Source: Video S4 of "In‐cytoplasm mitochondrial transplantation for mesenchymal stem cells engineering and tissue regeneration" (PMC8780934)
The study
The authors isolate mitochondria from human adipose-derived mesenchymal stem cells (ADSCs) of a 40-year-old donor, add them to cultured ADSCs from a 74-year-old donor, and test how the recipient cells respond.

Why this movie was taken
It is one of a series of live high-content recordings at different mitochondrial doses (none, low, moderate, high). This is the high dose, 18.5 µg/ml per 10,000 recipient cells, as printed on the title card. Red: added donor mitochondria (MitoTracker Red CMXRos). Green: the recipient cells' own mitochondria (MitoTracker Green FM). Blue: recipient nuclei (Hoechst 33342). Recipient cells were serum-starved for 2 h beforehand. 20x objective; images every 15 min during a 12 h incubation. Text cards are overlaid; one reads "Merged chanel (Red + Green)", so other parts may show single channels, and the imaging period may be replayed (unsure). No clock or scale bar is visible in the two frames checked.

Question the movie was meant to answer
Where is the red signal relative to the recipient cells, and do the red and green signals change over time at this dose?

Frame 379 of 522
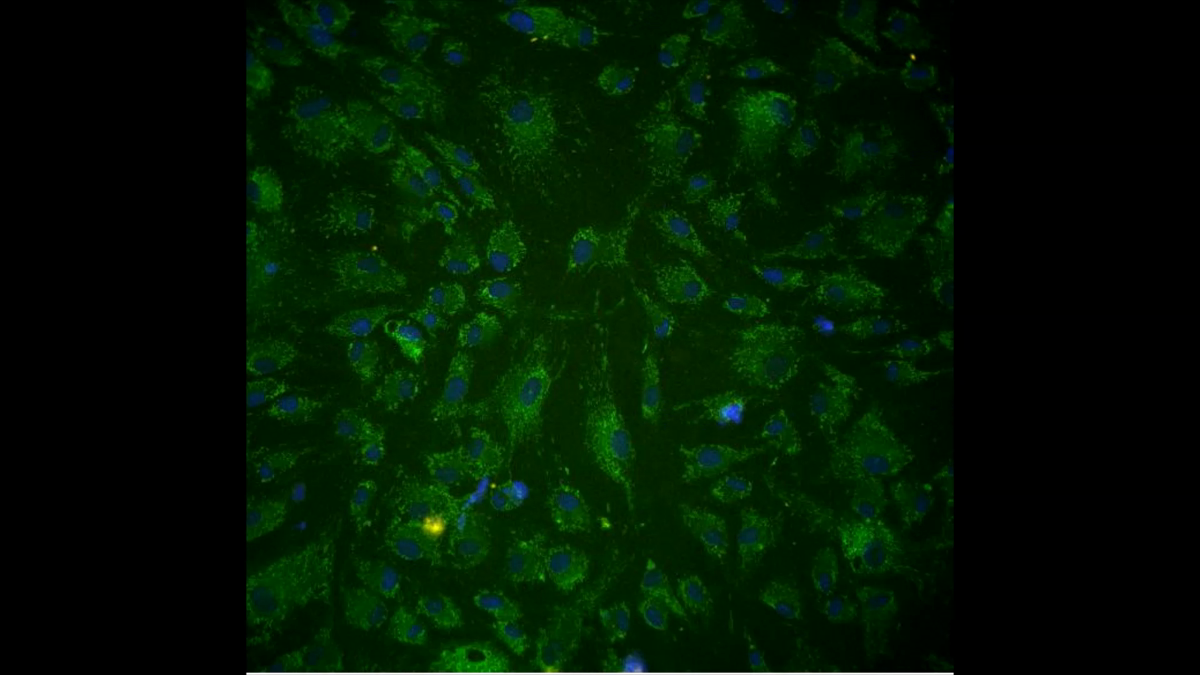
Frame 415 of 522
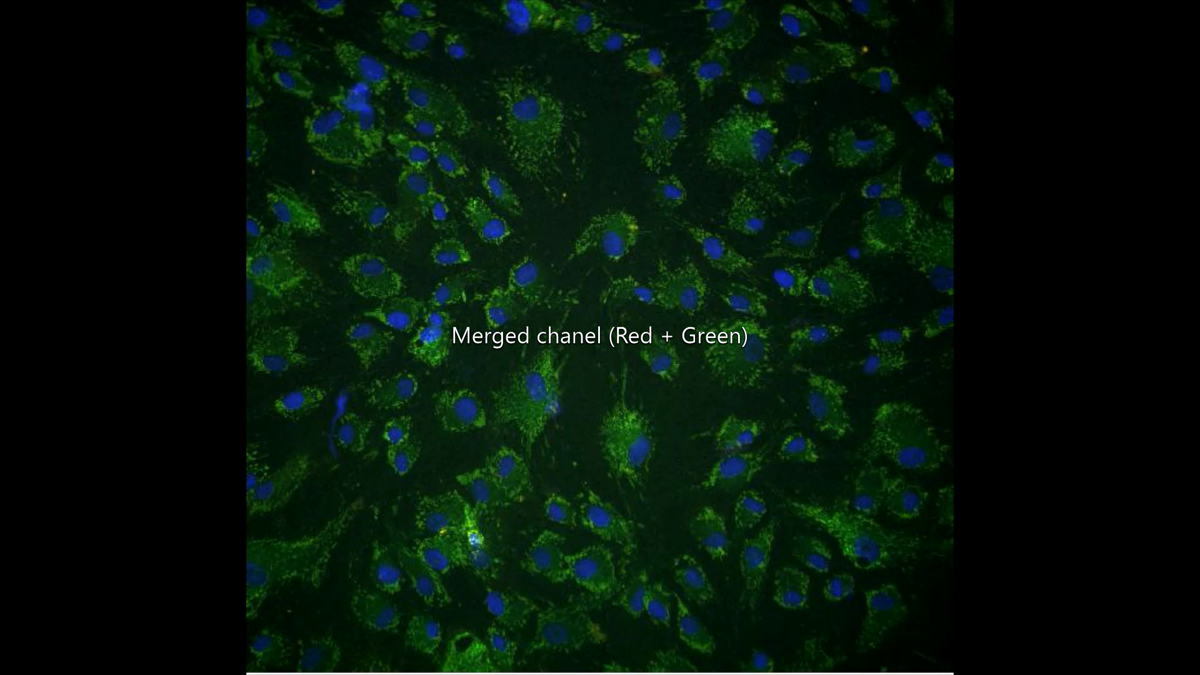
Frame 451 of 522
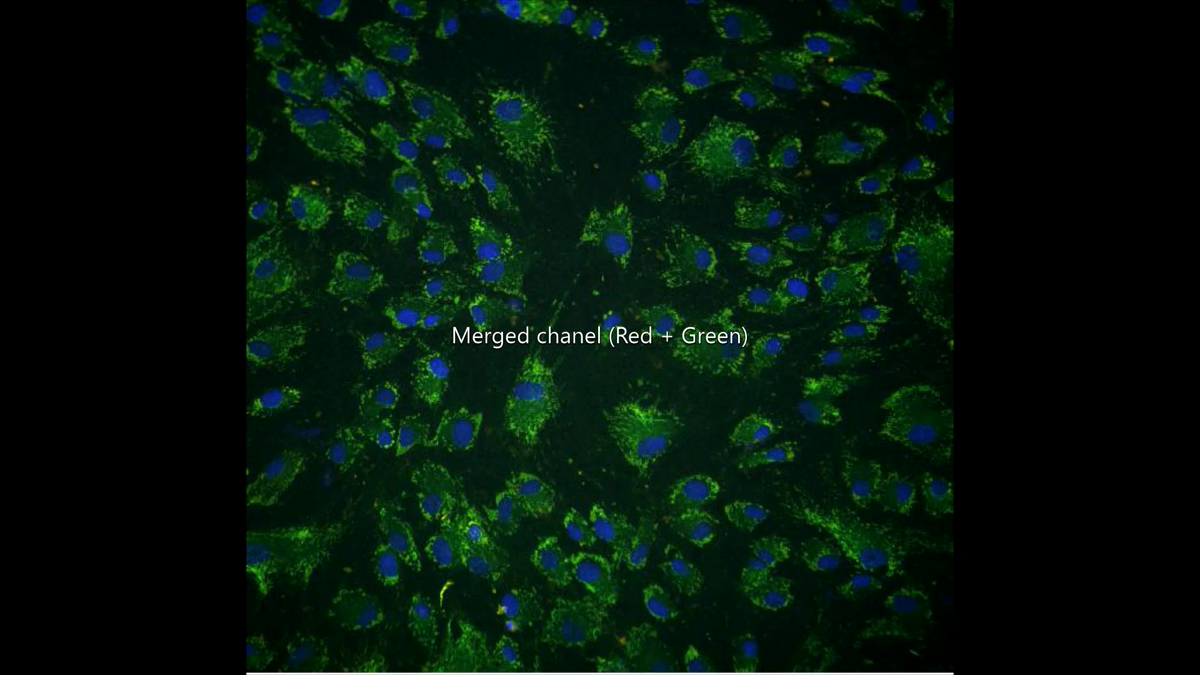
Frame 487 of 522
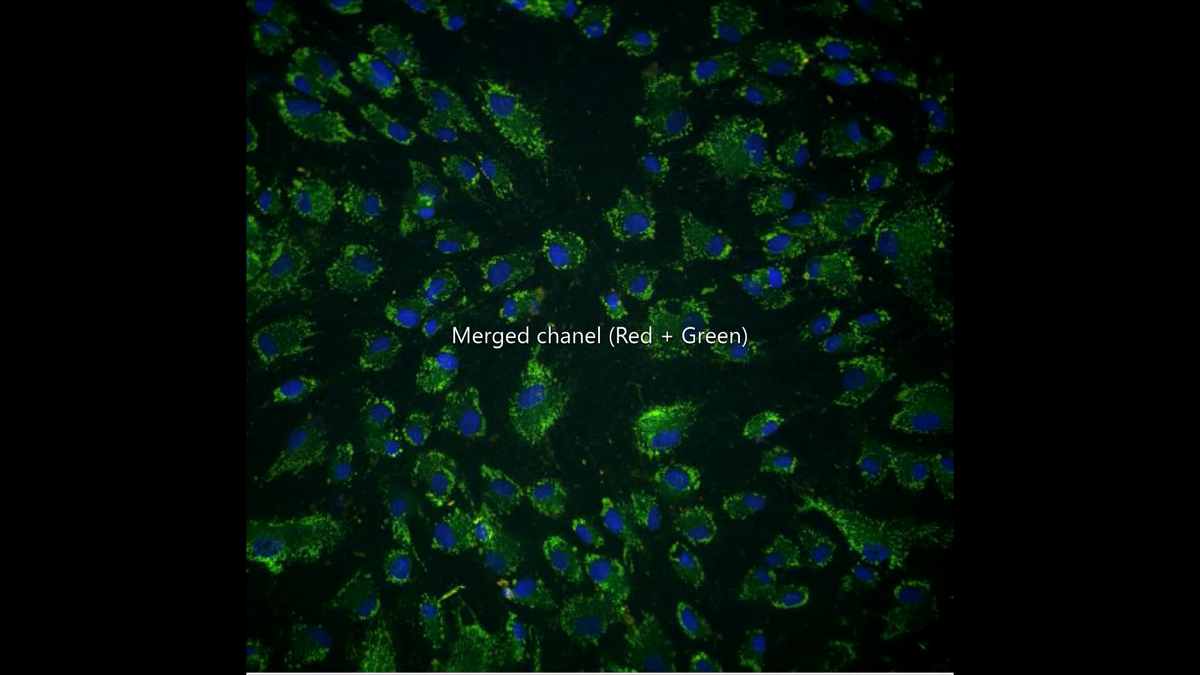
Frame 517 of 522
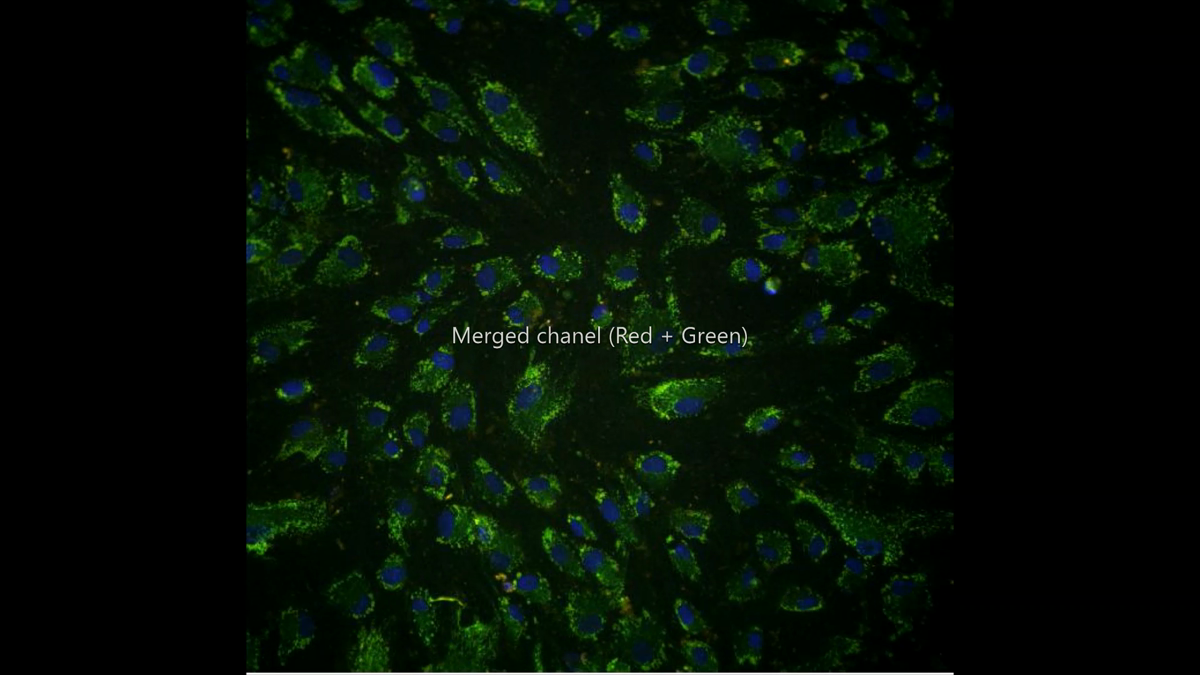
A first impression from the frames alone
Donor label comes to copy the host mitochondrial network granule by granule. Frames: cells that look almost purely host-labelled at the start carry mixed granules by the early replay, and donor label then follows the same arc, spray and mitotic ring as host label. Measurements in the notes: correlation rises from about 0.3 to 0.8, and about 94% of donor granules in cells lie on host granules, against about 40-45% by chance. Known: internalised particles usually spend time in endosomes or lysosomes separate from mitochondria, and MitoTracker dyes can transfer. Inference: such a complete match within hours suggests either very efficient mixing of organelles or redistribution of CMXRos into host mitochondria. A donor compartment distinct from the host network is largely missing, and this decides how the whole dose series should be read.

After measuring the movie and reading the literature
Donor mitochondria dye probably stains the recipients' own mitochondria
In one filmed field, the red "donor mitochondria" signal matched the recipients' own mitochondria in 89 of 96 cells at the first time step and 94 of 94 near the end, which suggests, but does not prove, that dye moved into host mitochondria rather than whole donor mitochondria being taken up one by one.

The tests that would settle this - supernatant alone, an encoded donor protein, donor mtDNA in recipients - cannot be done from the movies and were not found in the paper. What follows is a measured pattern and an inferred cause.

When isolated, red-stained mitochondria are given to cells whose own mitochondria are green, uptake should first look like separate red particles arriving in some cells. In this one high-dose field, red matches the host pattern in about 89 of 96 cells at the first step and 94 of 94 near the end; in the control about 4 of 111 cells pass the same threshold.

I compared the separate red and green replays because the merged frames mix the colours. Local red-green correlation is 0.58 at first and about 0.84 midway; shifted controls are near zero. Between 95 and 99% of in-cell red spots sit on bright host structures, against 40% by chance. The agreement is lost with displacement or mismatched time. The match is therefore real. "Comes to copy" is not well supported: 99% of 150 spots are on host structures at the first step, and late images dimmed to early signal-to-noise fall to 0.73-0.76. Some true rise may remain.

Bleed-through is unlikely: the control gives 0.00-0.05, while injecting 3% of green would give about 0.2. At the low dose, which the paper labels under 5% positive, few discrete spots are detected, yet about 88 of 96 cells show faint host-shaped red by step 22. Whole organelles arriving in rare cells would not do this.

Several results lean the other way. The moderate-dose field matches less well (r at most about 0.6, about 52 of 75 cells), with uneven cells. At the low dose the match is nearly absent at first. At the high dose, red spots between cells increase, most but not all without green, and the brightest in-cell red spots become poorer in green. True donor particles are probably present too.

I conclude, at about 75%, that most in-cell red at the high dose is CMXRos redistributed into host mitochondria. Rapid organelle mixing is the main rival; a widefield 20x movie cannot exclude it.

The paper shows the overlap in Fig. 2a but reads it as mitochondria at the plasma membrane, and plots no overlap measure. Dye transfer without mitochondria is established, and an earlier isolated-mitochondria study with leak precautions saw no fusion and under 1% donor mtDNA. This is a new case of a known caveat; only the setting is new.

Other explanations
1. Real uptake followed by mixing or fusion of donor with host mitochondria, about 13%. For: red comes with a mitochondrial fraction and rises over about 6 h (Fig. 2d,e); red particles exist; the moderate dose is uneven. Against: no separate red stage was seen before the network pattern at the high dose; nearly every cell is labelled there; the pattern appears in about 88 of 96 cells of the field labelled <5% positive. In MitoCeption, which took precautions against dye leak, donor mitochondria lay among host mitochondria, fusion was not observed, and donor mtDNA was 0.21-0.69% of host. Imaging started at an unknown delay, so very fast mixing is not excluded.

2. Green-to-red bleed-through or display artefact, about 4%. Against: bright-green control gives r 0.00-0.05, although injecting 3% of green gives 0.18-0.20; red rises while green falls. Caveat: unknown display scaling per movie.

3. Donor mitochondria stuck on the cell surface, as the Fig. 2a cartoon states, about 4%. Against: surface particles should not coincide with host structures at zero shift, and most particles outside cells lack green. Widefield 20x cannot exclude some.

4. MitoTracker Green moving into donor mitochondria, about 4%. For: it would also make double-labelled granules, and 13-42% of extracellular red spots show some green. Against: the green fraction outside falls with time, and in-cell green has the same granular form in the control.

A mixture, mostly dye with some true particles, is the expected form of the best explanation.

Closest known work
Nearest: PMC13030966 (opened): MitoTracker CMXRos transfers from astrocytes and conditioned medium to neuronal mitochondria within minutes, without GFP- or DsRed-tagged mitochondria. Same: dye appears on recipient mitochondria. Differs: whole cells or medium, neurons, genetic control. What is left as new is only the setting: isolated mitochondria added to ADSCs at graded doses, with host-shaped red in a field the authors count as <5% positive.

PMC10917768 (opened): MitoTracker Red and other dyes transfer far more than mito-GFP, from mouse adipose MSCs, mitochondria-depleted cells and red blood cells. Differs: co-culture, mainly flow cytometry, contact-dependent.

PMC4358056, MitoCeption (opened): isolated MSC mitochondria, red on green, with dye-leak precautions; donor mitochondria near or spread through the host network, no fusion seen, donor mtDNA 0.21-0.69% of host. Closest design; it found less complete overlap.

PMC7318752 (opened in passages): isolated BMSC mitochondria, 4.43-90.90% positive cells by dose; avoids EDTA to limit dye leak.

PMC13655360 (review, opened in passages): persistent tracers and debris obscure signal origins.

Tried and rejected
Merged-frame correlation: rejected, orange red leaks into green and gives r 0.50-0.54 with no donor mitochondria. First pass with text card and nuclei unmasked: saturated text dominated the percentiles, so both were masked. Bleed-through: tested with the control movie and injection, rejected. Misregistration as cause of the weaker moderate-dose match: best shift is 1 px and adds about 0.01-0.03 to r, so it does not explain it; that weaker match stays unexplained. The moderate green-triggered red average is also visibly broader than in the high dose. Between-cell red CV (high 1.30 to 0.37, moderate 1.03 to 0.46, low 1.7-3.3): not decisive, because background makes it unstable, but the uneven low and moderate values lean against uniform dye. Cross-movie intensity comparison: not used, display scaling differs. Clock: 24 steps over 12 h imply about 30 min each against 15 min stated; not verified, so steps are reported.

